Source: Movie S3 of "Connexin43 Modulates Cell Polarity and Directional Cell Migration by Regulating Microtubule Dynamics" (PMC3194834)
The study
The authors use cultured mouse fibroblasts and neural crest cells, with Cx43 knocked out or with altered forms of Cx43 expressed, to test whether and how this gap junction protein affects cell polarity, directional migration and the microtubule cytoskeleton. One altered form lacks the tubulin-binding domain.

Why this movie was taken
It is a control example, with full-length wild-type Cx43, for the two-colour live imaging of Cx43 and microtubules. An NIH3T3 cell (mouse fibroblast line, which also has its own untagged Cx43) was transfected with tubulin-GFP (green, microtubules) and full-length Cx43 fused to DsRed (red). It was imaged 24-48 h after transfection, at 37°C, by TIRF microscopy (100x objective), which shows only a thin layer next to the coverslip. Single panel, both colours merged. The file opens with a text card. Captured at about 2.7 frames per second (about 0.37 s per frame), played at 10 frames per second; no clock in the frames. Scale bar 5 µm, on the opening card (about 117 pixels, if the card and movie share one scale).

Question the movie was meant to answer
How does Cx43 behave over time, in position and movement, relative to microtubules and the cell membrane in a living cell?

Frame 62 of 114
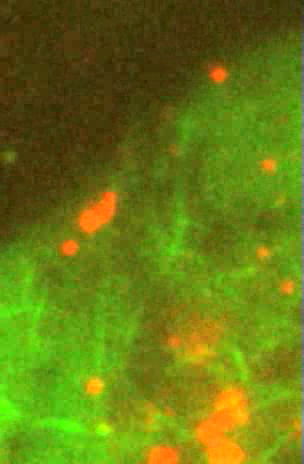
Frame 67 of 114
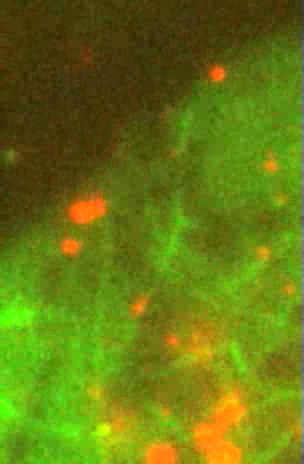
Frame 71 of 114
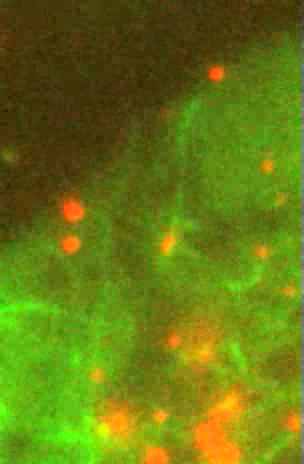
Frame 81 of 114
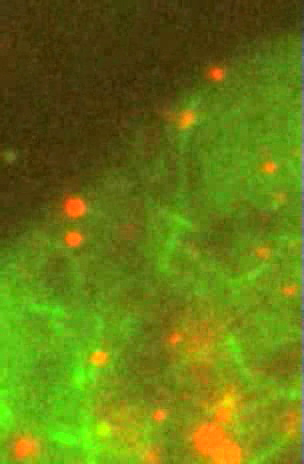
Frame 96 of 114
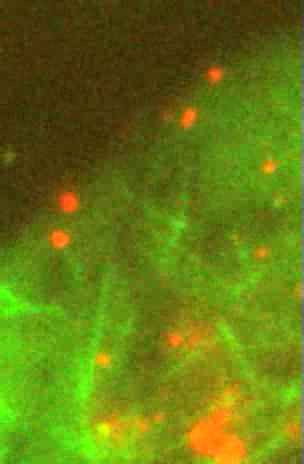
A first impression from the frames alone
The Cx43 carrier brakes before its track ends, then stays put as the microtubule end shrinks past it. Seen: the carrier runs outward, meets the filament by frame 71, and slows sharply between frames 76 and 81 while the filament still extends beyond it. It then holds its place as the outer filament disappears (81-97) and to the end of the movie. Inference: a cue at the cortex or membrane stops the cargo, rather than the end of the track. This separates microtubule delivery from peripheral retention within a single event. Alternatives are motor tug-of-war, an obstacle, or transfer to an unresolved second filament.

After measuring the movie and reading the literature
Connexin particle slows before its microtubule track ends
In the one run that could be measured, a particle of the gap-junction protein Cx43 speeding along a microtubule slowed about fourfold on nearing the cell edge although visible track still lay ahead, stopped at about the time the retreating microtubule end reached it, and stayed put after that microtubule was no longer visible.

This rests on one event: the single long outward run of a Cx43 particle in Movie S3, the run shown in Fig. 8C. What stopped the particle cannot be tested here, since there is no actin, membrane or motor marker and no second comparable run.

I tracked the particle and the tubulin end along the same curved path, then refitted the end 18 ways. Braking and halting are two steps. The particle covers about 23 pixels per frame, nominally 2.6 µm/s, until frame 75, then drops to about 5. At frame 76 the filament end is 60 pixels, about 2.6 µm, ahead; every fit agrees (lowest 59). Running out of track did not cause the brake. Distance to the cell edge falls steeply until frames 75-76 and then stays constant, at 0.4-1.0 µm depending on edge threshold, so the particle slows as it reaches the margin and creeps along it.

The halt, at frame 82-83, is different. The end has been retreating and lies about 14-16 pixels beyond the particle's centre, barely past its front. Tubulin signal just ahead of the particle is then only marginally above filament-free frames (z 1.6-3.1, against a noise maximum of 2.3). So the particle stops at about the time the end arrives, and the first reader's wording is right for the brake but not shown for the stop. The end is behind the particle from frame 86. The particle remains about 22 frames after the outer filament vanishes from view, without losing brightness.

Whether the filament truly shortened is also less certain than it looks. The early retreat, frames 77-84, is progressive. But faint mid-track signal falls at frame 85, before the inner bright part fades at 88-92, which suggests lifting out of the TIRF layer may contribute. That mid-track was barely detectable while it apparently carried cargo, so an unseen microtubule under the halted particle is possible.

A contact or tether at the cortex is a fair inference, at about 0.45. A motor or lattice change could explain the brake alone (PMC7710357).

The paper reports transport to the membrane; in the passages read and in Figs 7 and 8 it gives no speed, brake, filament loss or retention. Its Fig. 8C times imply half the stated frame interval, so absolute speeds carry a twofold doubt. Microtubule delivery followed by cortical immobilisation is known for Rab6 vesicles (PMC5399970). What is left is one Cx43 example in which cargo and track end can be followed together. Movie S4 showed no comparable run.

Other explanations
1. Track end stops it. Excluded for the brake (60 px ahead, 18/18 fits). Not excluded for the halt (tip arrives then; lead not significant). About 0.35 for the halt.
2. Change in motor state, lattice or obstacle (tug-of-war, poor kinesin binding on freshly grown microtubule). For: the slow phase is on outer lattice grown or made visible in frames 56-78; PMC7710357 says KIF5B binds freshly polymerised ends poorly. Against: does not explain holding. About 0.35 for the brake.
3. The filament left the TIRF layer instead of shortening. For: mid-track signal falls at frame 85 before the inner part; last 35 px fade in 3-4 frames with falling amplitude. Against: tip retreats progressively 186 to 166 px in frames 77-84 in all fits at near-constant plateau. About 0.35 for the later loss (85-92), 0.1 for the early retreat.
4. A dim or out-of-layer microtubule still holds it. No green excess under the particle from frame 88, but the mid-track was barely detectable (z up to 3.3) even while serving as the apparent track, so this measurement could miss one. About 0.25.
5. Steep tilt making projected speed fall: under 0.1.
6. Drift, splice, bleed-through: rejected.

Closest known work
Nearest: PMC5399970 (opened by passages), a review: vesicles travel on microtubules, meet tethers, dock and fuse; Rab6A vesicles immobilise and fuse at cortical LL5β sites; without ELKS they accumulate at the periphery. Same: microtubule delivery then cortical immobilisation. Left as new: a Cx43 particle, with track end and cargo followed together in one event, the brake falling 2.6 µm short of the end.
PMC7710357 (passages): Rab6 vesicle arrival at plus ends depends on KIF5B/KIF13B; supplies rival 2.
PMC6605799 (passages): post-Golgi cargo arrives on microtubules at hotspots beside focal adhesions; different cargo, no single track end followed in passages read.
PMC3423385 (passages): GLUT4 fusion sites correlate with microtubules; cites Lizunov 2005 on halting and tethering (PMC2171949 attempted, not in the collection).
PMC7764618: my search words on pausing found no match.
From memory, not opened: Smyth 2012 (actin 'rest stops' for Cx43 vesicles), Shaw 2007, Lauf 2002, Schmoranzer and Simon 2003. If the first is as I recall, pausing of Cx43 carriers away from track ends is already published.

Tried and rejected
Splice/duplicates: none after the title card. Drift: stationary dot steady after frame 83. Bleed-through: removed by subtracting late frames with the particle in place. Fusion with dispersal: red steady. Faint pre-existing red spots near the brake and halt sites: too weak and n = 1 to call docking sites. Same straight-run detector on both two-colour movies: main 6 hits of 41 tracks, the frame 70 hit being this run (positive control); I viewed the frames of three others: two (39, 60) show no second outward run along a filament, and frame 102 is a particle leaving the margin inward. The hits at 67 and 85 lie in the crowded lower cluster and were not resolved individually. S4: 1 hit, a drifting blob. An earlier S4 tracker was swamped by noise. My first claim that the halt falls 17-21 px short of the end was narrowed after a check.

